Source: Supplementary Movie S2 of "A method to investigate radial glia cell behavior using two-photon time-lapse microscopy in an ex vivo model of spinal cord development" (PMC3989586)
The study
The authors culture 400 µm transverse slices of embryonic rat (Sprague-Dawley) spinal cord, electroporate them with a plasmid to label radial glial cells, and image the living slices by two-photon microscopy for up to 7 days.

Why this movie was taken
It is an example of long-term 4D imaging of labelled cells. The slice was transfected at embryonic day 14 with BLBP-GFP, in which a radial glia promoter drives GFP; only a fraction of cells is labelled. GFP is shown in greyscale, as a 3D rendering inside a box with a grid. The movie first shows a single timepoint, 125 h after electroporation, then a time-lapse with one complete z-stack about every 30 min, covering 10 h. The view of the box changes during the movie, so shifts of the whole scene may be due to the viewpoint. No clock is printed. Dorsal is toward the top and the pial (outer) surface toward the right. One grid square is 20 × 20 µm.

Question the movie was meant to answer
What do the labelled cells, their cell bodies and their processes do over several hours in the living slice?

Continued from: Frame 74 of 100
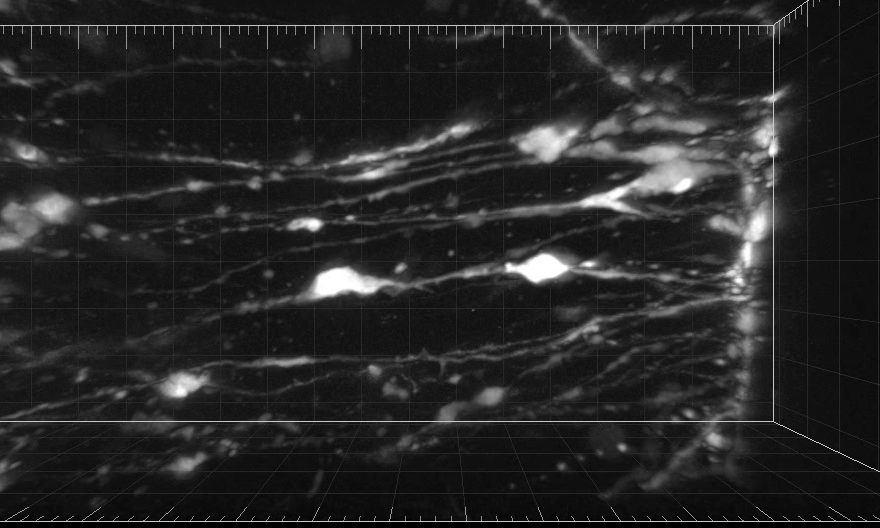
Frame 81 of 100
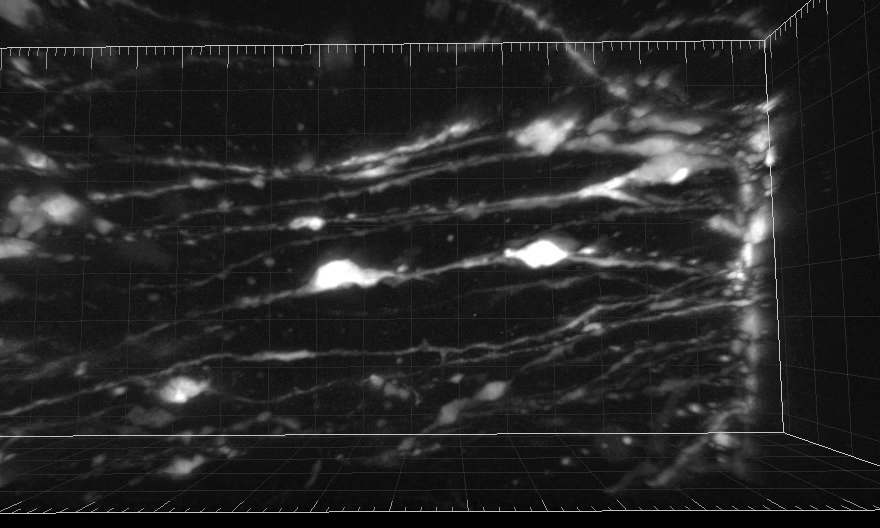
The cells show no change of their own here. Every soma keeps its shape and its place along its fibre while the scene slowly tilts, so the time-lapse has reached its last timepoint, the one described in the previous note. This stillness is not evidence that migration has stopped, and the forked cell's stub and the knobbly upper soma are simply held as they were.

The tilt does separate structures by depth. The fibre bundle below the lead soma opens near the pia into distinct strands, supporting closely packed radial processes that other cells could follow. The clump of somata farthest inward spreads into separate bodies, which favours neighbours at different depths over one lobed cell. A small bright spot beside the follower's leading process shifts closer to it, so it probably lies at another depth; it was also there before the follower arrived. It is therefore not a filopodium, and that reading now rests on the short prongs along the underside of the process, which stay attached as the view turns. The forked cell's soma stays continuous with its chosen arm, supporting real occupation of that branch.

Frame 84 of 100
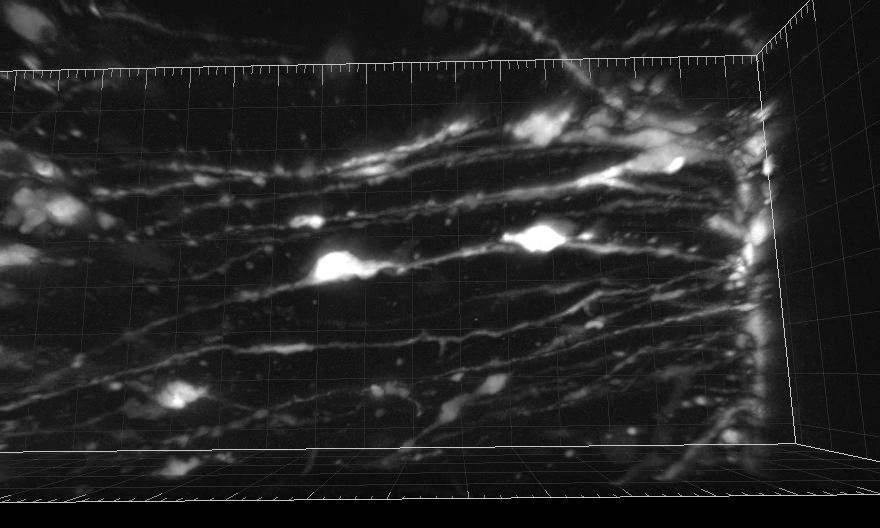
The cells show no change of their own: each soma keeps its shape and its place along its fibre while the box keeps tilting, so this is still the held final timepoint. It cannot show whether the lead soma and its follower are resting between jumps or have stopped.

The tilt adds a little anatomy. The long radial fibre below these two cells separates further from the strands beneath it, yet its short downward spur stays attached. This favours a genuine side branch over a crossing strand, perhaps a filopodium or an early collateral, since radial processes in other developing neural tissue can bear such twigs. The small spot beside the follower's leading process now overlaps it, as a separate body at another depth would. The short prongs are hard to see from this angle, so the filopodia reading is neither helped nor weakened.

The follower and lead soma remain on what looks like one track. Their processes overlap along it, fitting migration along a shared radial guide, although two closely apposed fibres would look the same.

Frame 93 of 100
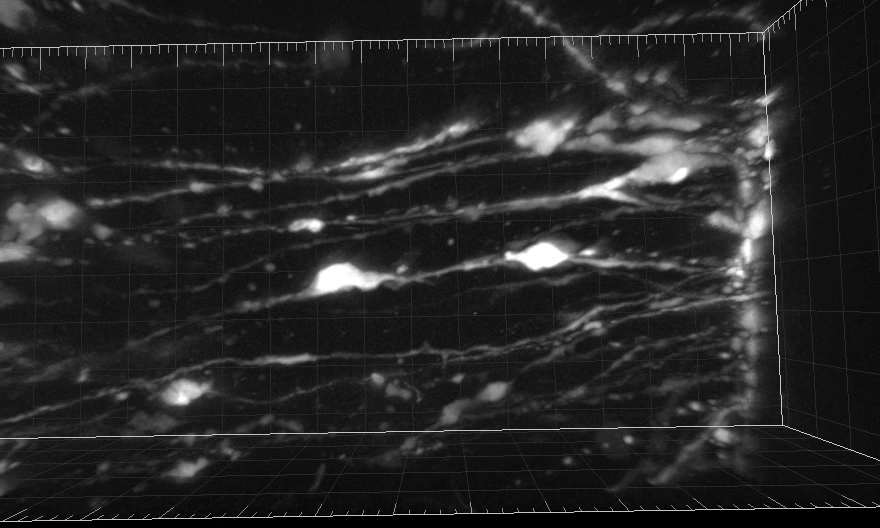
The cells show no change of their own here. Every soma and process keeps its shape and order along its fibre while the box rocks one way and then back, so this is still the held final timepoint. Whether the follower and lead soma would jump again, or the forked cell would lose its stub, cannot be judged.

The changing angle does settle some anatomy. The small spot beside the follower's leading process, which overlapped it before, now stands clear of it again. It is therefore probably separate debris or a bit of another cell. The short prongs under the same process reappear and are still attached, so small filopodia at the follower's front remain possible. The spur on the long radial fibre looks shorter but keeps its base, as a side twig angled into depth would, though it now nearly meets a neighbouring strand and a crossing fibre remains possible. The process linking follower and lead soma stays continuous from this angle too, supporting one shared radial track.

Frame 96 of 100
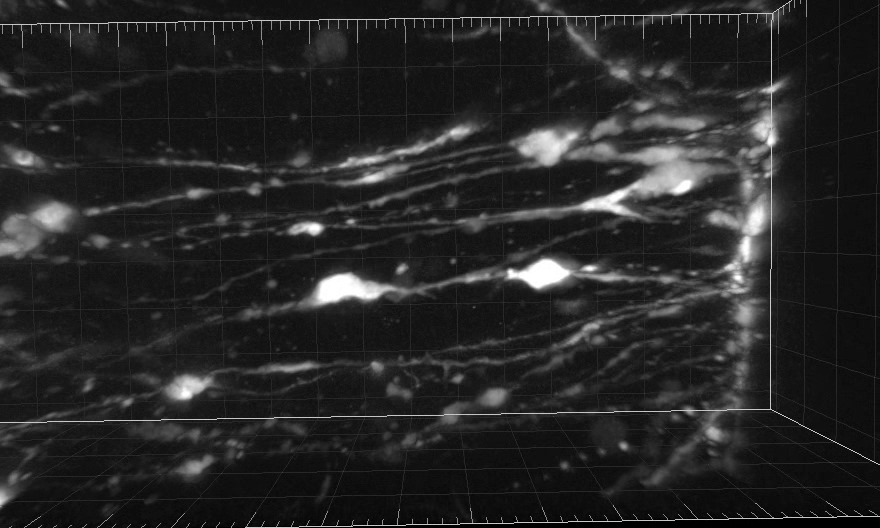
The cells show no change of their own: somata, processes and pial endfeet keep their shapes and shift only as the view tilts further, so this is still the held final timepoint and the pauses remain uninterpretable.

The new angle does complicate the track shared by the follower and lead soma. A dim fibre that the lead soma hid from the last few angles emerges beside it and runs obliquely toward the pial tissue near the forked cell. A fibre on this course already crossed here before the lead soma arrived, so it is probably a separate process at a different depth, and part of the apparent link between the two somata may belong to it. My note that continuity supports one shared track was therefore too simple: several closely apposed processes are more likely. Such a bundle could still guide both cells, though GFP cannot show which process belongs to which. The short prongs ahead of the follower stay attached from this angle as well, as small side branches would.

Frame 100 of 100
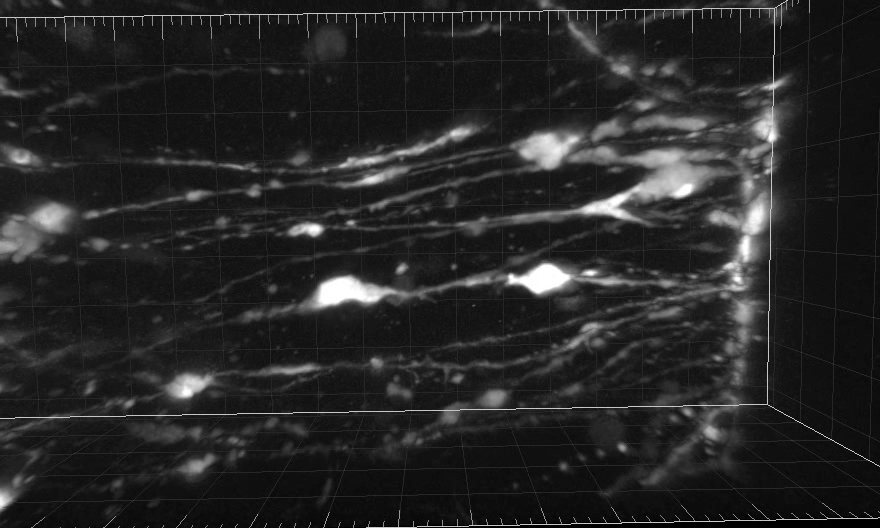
The cells show no change of their own here: somata, processes and pial endfeet shift only with the slight further tilt, so the movie ends on its held final timepoint. Whether the paused cells would jump again stays open.

The tilt further weakens the idea of one shared track. The oblique fibre beside the lead soma stands farther from it, and the process ahead of the follower now lines up with that fibre at least as well as with the lead soma's rear knob. The follower's leading process may therefore bypass the lead soma, though overlap in depth could mimic this.

Over the 10 h, then, several somata advanced toward the pia in brief jumps separated by pauses, often into a process that had swollen first, while the pial band stayed largely in place. One cell appeared to choose between branches, one long process withdrew inward by roughly 70-80 µm, and no division was clearly seen. Nuclear movement, rear contraction and any glial fate remain inferences, because GFP shows only cell shape.

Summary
Radial glia span the developing cord, and their pially directed processes can serve as routes for displaced somata. Here BLBP-GFP fills the labelled cells and possibly recent descendants. Frames 1–42 show one timepoint at 125 h after electroporation, from changing angles. The time-lapse runs from frame 43 to frame 73, with a new volume every second frame, and that last volume is held to the end. Sixteen steps over 10 h make each about 30–40 min.

Several somata moved toward the pia asynchronously, in jumps of about 20–60 µm, often within one step, separated by pauses. Leading processes often swelled first, then the soma occupied them and rear wisps disappeared. Against the back grid, the upper bright soma advanced about 155 µm and the forked cell's about 105 µm. These are upper estimates, because cells in front of the grid look magnified. On the central track, a lead soma and follower moved similarly, but their identities became uncertain near frame 63. One long process went the other way, its end withdrawing roughly 70–80 µm. The pial band stayed in place to within about a micrometre on average. This fits somal translocation, though guided migration along neighbouring fibres is possible.

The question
Partly answered. Labelled somata migrate mainly pialward in stepwise jumps, while others barely move (frames 43–73, especially 53, 59, 63, 65 and 71). Processes thicken, shorten and remodel: the forked cell enters one arm and its other arm shortens to a stub (frames 53–69), the spindle beside it leaves the fork and ends as a fan against the pial band (frames 53–73), and the long upper fibre retracts inward in steps (frames 57–73). No clear division occurs. Frames 1–42 and those after 73 are held timepoints, so they show arrangement only. The movie cannot establish nuclear position, whether each soma moves in its own process or along another's, whether the cells become astrocytes, or whether the final pauses are lasting.

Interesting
First, leading processes swell before somata jump (frames 49–53, 57–59, 63–65 and 69–71). In migrating cortical neurons, a swelling forms, the nucleus elongates into it and the cycle repeats; a review describes it as specific to neurons (PMC5532600). Myosin II is activated at the cell rear in migrating olfactory interneurons (PMC11790904). So either some of these BLBP-GFP cells are young neurons, or glial-lineage cells share the mechanism. I am fairly confident in the sequence, but not in its mechanism or the cell type. Labelling nuclei, centrosomes and myosin II at 2–5 min intervals, with low-dose blebbistatin, then staining the same cells for neuronal and glial markers, would test it.

Second, the forked cell enters one branch while the other shortens unevenly (frames 45–73), ending as a stub after losing contact with the neighbouring spindle (frames 65–69). Branch choice may follow adhesion or pial contact. Confidence is moderate, from one cell. Imaging many forked cells, then laser-cutting one arm or blocking integrins, would test whether contact decides.

Third, the long upper fibre's bright end withdraws inward while nearby somata move pialward (frames 57–73), quickly at first, then with a pause around frames 65–71, when it is a small knob. It could be a radial process detaching before glial transformation, an exploring process pulling back, or damage; the movie does not show that it had been anchored at the pia. Confidence in the withdrawal is high, in its cause low. Membrane labelling with a death reporter, followed by staining the same cell for GFAP, would separate these.

